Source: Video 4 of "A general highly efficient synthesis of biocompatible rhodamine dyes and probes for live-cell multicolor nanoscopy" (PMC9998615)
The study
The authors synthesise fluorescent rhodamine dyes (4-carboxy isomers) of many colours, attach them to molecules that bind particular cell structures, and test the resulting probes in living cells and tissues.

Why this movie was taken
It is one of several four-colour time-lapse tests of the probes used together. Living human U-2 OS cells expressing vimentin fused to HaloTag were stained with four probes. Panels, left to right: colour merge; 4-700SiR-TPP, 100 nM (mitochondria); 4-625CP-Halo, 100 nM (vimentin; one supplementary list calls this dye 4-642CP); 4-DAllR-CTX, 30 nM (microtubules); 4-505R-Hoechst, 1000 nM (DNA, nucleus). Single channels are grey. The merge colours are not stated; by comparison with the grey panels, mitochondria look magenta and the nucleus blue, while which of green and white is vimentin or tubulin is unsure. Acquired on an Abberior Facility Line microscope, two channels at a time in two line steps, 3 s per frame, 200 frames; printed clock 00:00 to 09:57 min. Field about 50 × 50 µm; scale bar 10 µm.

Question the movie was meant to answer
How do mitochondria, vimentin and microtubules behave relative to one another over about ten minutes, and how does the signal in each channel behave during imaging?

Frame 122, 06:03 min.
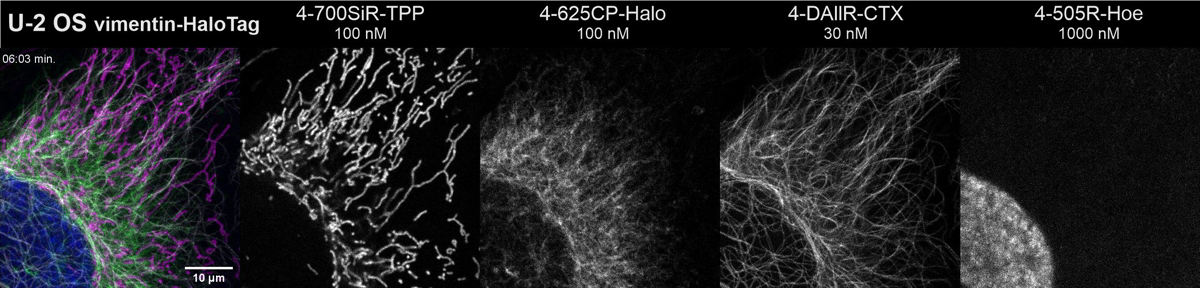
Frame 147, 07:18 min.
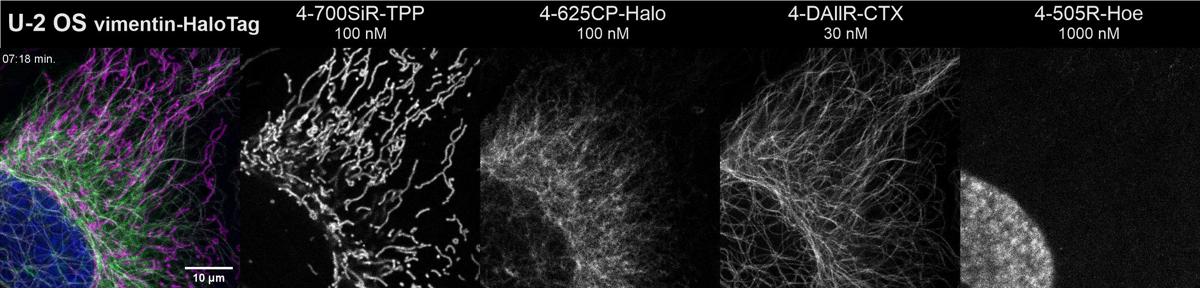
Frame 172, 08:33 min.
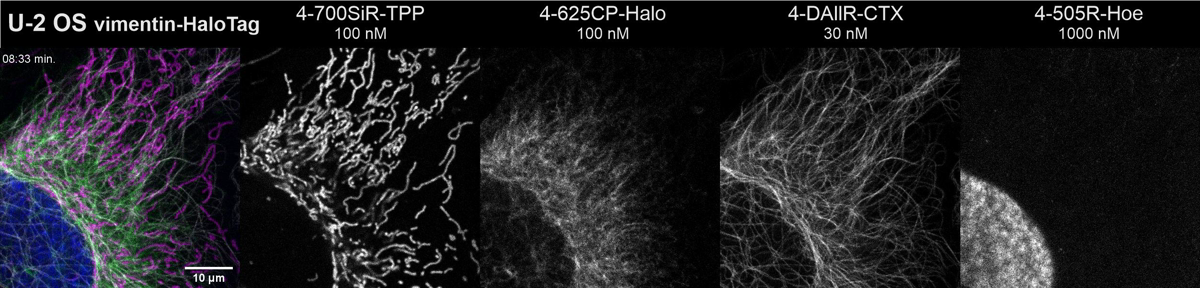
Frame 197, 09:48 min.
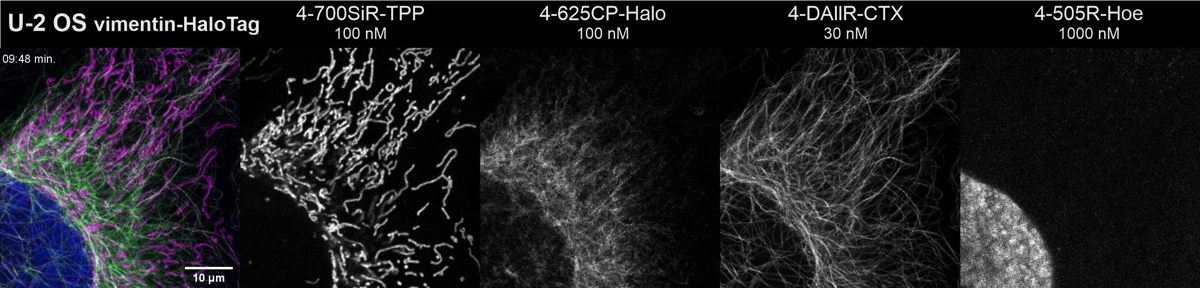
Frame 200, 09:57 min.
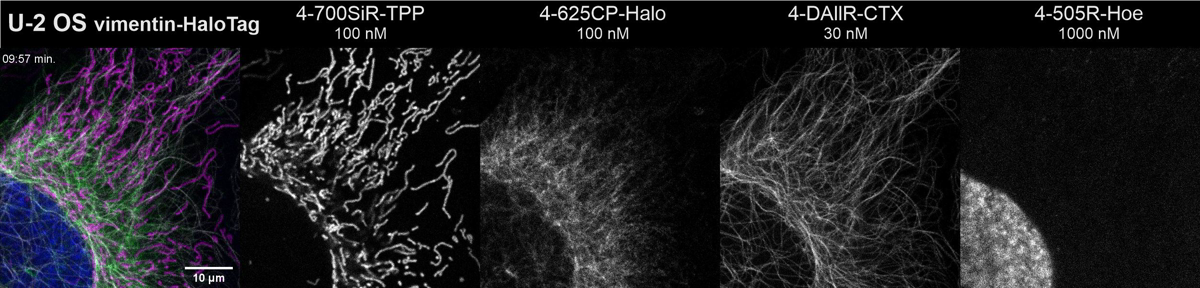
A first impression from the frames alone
A small connected group of mitochondria loses TPP signal almost at once and regains most of it within a minute. Seen: threads present at frame 148 are largely missing by frame 154, leaving a dark patch with a few bright pieces. The notes record the loss at 07:30–07:33, about 80% along one thread by 07:36, a faint haze, and recovery to about 70% by 08:33 along the same path. Nearby mitochondria, vimentin and microtubules do not change, which argues against a focus shift. Known: cationic dyes leave depolarised mitochondria, and light on accumulated dye can trigger transient depolarisation. Inferred: the dimmed threads share one electrical unit, so the edge of the dark patch may mark where mitochondria are truly continuous rather than only touching. The event could therefore test the fusion contacts that the other notes cannot resolve.

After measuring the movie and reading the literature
Mitochondria briefly lose dye; neighbours sometimes brighten
In one living cell, a group of thread-like mitochondria suddenly lost a dye that is held in by their electrical charge, mitochondria within about 4 micrometres briefly brightened, and the threads mostly refilled over about a minute; we found three similar dye losses, one more in this cell and two in a blood-vessel cell, but clear brightening of neighbours in only two of the four events.

The tests that would settle cause are missing: no potential-independent marker, no second reporter, no light series. What follows is what the pixels allow.

The event is real. A set of joined-looking mitochondrial threads in one U-2 OS cell kept normal TPP signal to frame 150, dimmed slightly at 151, and by 153 held 20% of it. Signal returned along the same path to 70% by frame 172 and about 83% by the end. Vimentin, tubulin and DNA on the same pixels changed by 4% or less. A 12.5 µm path fell within the same frames.

The reader's statement that nearby mitochondria did not change is wrong here. Signal 1-4 µm away rose 10.5%, above all 150 other times, and equalled 57% of the loss; the haze between threads doubled for two frames. Against this, box means on three brightened pieces barely rose or fell, and part of the loss is not recovered nearby.

Similar losses occur four times in 2 of 4 movies: twice in this cell and twice in one HUVEC. The surrounding haze rises in 4 of 4; neighbours brighten beyond chance in only 2 of 4. The second event in this cell is the weakest, because its thread moves and breaks up. The fibroblast movies gave seven tiny candidates, most of them retraction or motion.

Best explanation: transient depolarisation with dye release and reloading (93% for three events, about 80% for the fourth), with uptake by neighbours in two. A shared electrical unit is inferred (about 70%), not shown: frames are 3 s apart, and flat tracing joins the dark thread to a clump that stayed bright or not, depending on threshold. The trigger is unknown; the movie with the highest 700 nm setting had no event and the one with the lowest had two.

The passages and figures I opened in the source paper do not report this; they call Movies 1 and 2 low in bleaching and plot nothing from the movies.

The phenomenon is known. Nearest is PMC5404225: connected mitochondria lose TMRE together and neighbours take it up. Light-driven flicker with adjacent brightening (PMC4244163), flicker used to outline electrical units (PMC4967731), and potential spread without matrix mixing (PMC3981180) are also in print. What remains is modest: 4-700SiR-TPP, presented as a mitochondrial stain, behaves as a reversible potential-dependent dye in one U-2 OS and one HUVEC cell, so a thread that vanishes in such a movie need not have gone.

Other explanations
1. Focus change or local axial movement, about 3% for the main event. Against: other channels nearly flat on the same pixels, haze, neighbour gain, return along the same path. For: a whole-field step at frame 156, but 4 frames after the loss. In HUVEC event 1 the other channels shifted by -7%, +7% and +6% on the threads, so slight movement there is possible but too small to explain a loss to 0.19.
2. Photobleaching or dye destruction, about 1%. Against: patchy, abrupt, reversible, with haze in 4 of 4 events. For: summed local signal is not fully conserved (neighbour gain 57% of the loss in the main event, 28% in the second HUVEC event), which spread out of plane would also give.
3. Sideways motion of threads, about 1% for the main event. It explains false detections at frames 61-82 and most fibroblast candidates.
4. Neighbours hyperpolarise by fusion-pore coupling (PMC3981180) rather than only taking up released dye, about 10% as a contributor. Strongest gains lie close by; graded gain to about 4 µm in many pieces argues against it as sole cause. Not separable here.
5. A fast wave between separate organelles instead of one continuous unit, about 25%. No front at 3 s per frame.
6. Change of dye brightness at constant amount (quenching or de-quenching), about 2%. Against: haze and neighbour gain.
7. Neighbour brightening is condensation of existing pieces into brighter spots, about 10% as a contributor. For: box means did not clearly rise. Against: summed ring signal rose 10.5%.

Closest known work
Nearest: PMC5404225 (passages opened). In TMRE-loaded cells hit by ion microbeams, connected mitochondria up to 18 µm away depolarise together, some flicker or return, and released TMRE is taken up by surrounding mitochondria, which brighten. Same pattern; differs in trigger and dye.
PMC4244163 (passages opened): light on TMRM in myotubes causes cyclic efflux and re-uptake; adjacent domains brighten, and the authors suggest uptake. Differs in cell type and dye.
PMC4967731 (passages opened): flicker synchrony (FaLM) outlines electrically discrete mitochondria in clutter, the use the first reader proposed; it cites earlier work in cultured endothelial cells.
PMC3981180 (passages opened): potential drops spread through contiguous mitochondria more widely than matrix GFP; 66% of flashes came with hyperpolarisation of adjacent mitochondria. Electrical continuity therefore need not mean matrix exchange. It has a pH reporter and genetics, absent here.
Abstracts only: PMC8278022, PMC3587568.
Left as new: only that the probe 4-700SiR-TPP shows this behaviour, in 4 events in 2 of 4 movies (one U-2 OS and one HUVEC cell).

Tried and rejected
A smoothed-intensity drop detector mostly found moving threads; candidates at frames 61-82 were viewed and were motion. A skeleton detector was run on all four movies, and the seven fibroblast candidates were then viewed. Kymograph search for a travelling front: none at 3 s. Two-dimensional connectivity tracing depends on threshold and does not decide continuity. Neighbour gain as a general feature: rejected, above chance in only 2 of 4 events; on the peak measure, mitochondria 5-10 px away fell to 0.82-0.84 in the second main event and to 0.88-0.96 in the first HUVEC event. Mass balance beyond 30 px is swamped by the frame-156 step. In HUVEC the haze box stayed high (17-18) at frames 136-140, when the mitochondria had reloaded, so its late values may include moving mitochondria. A simple light-dose explanation is not supported by the settings.

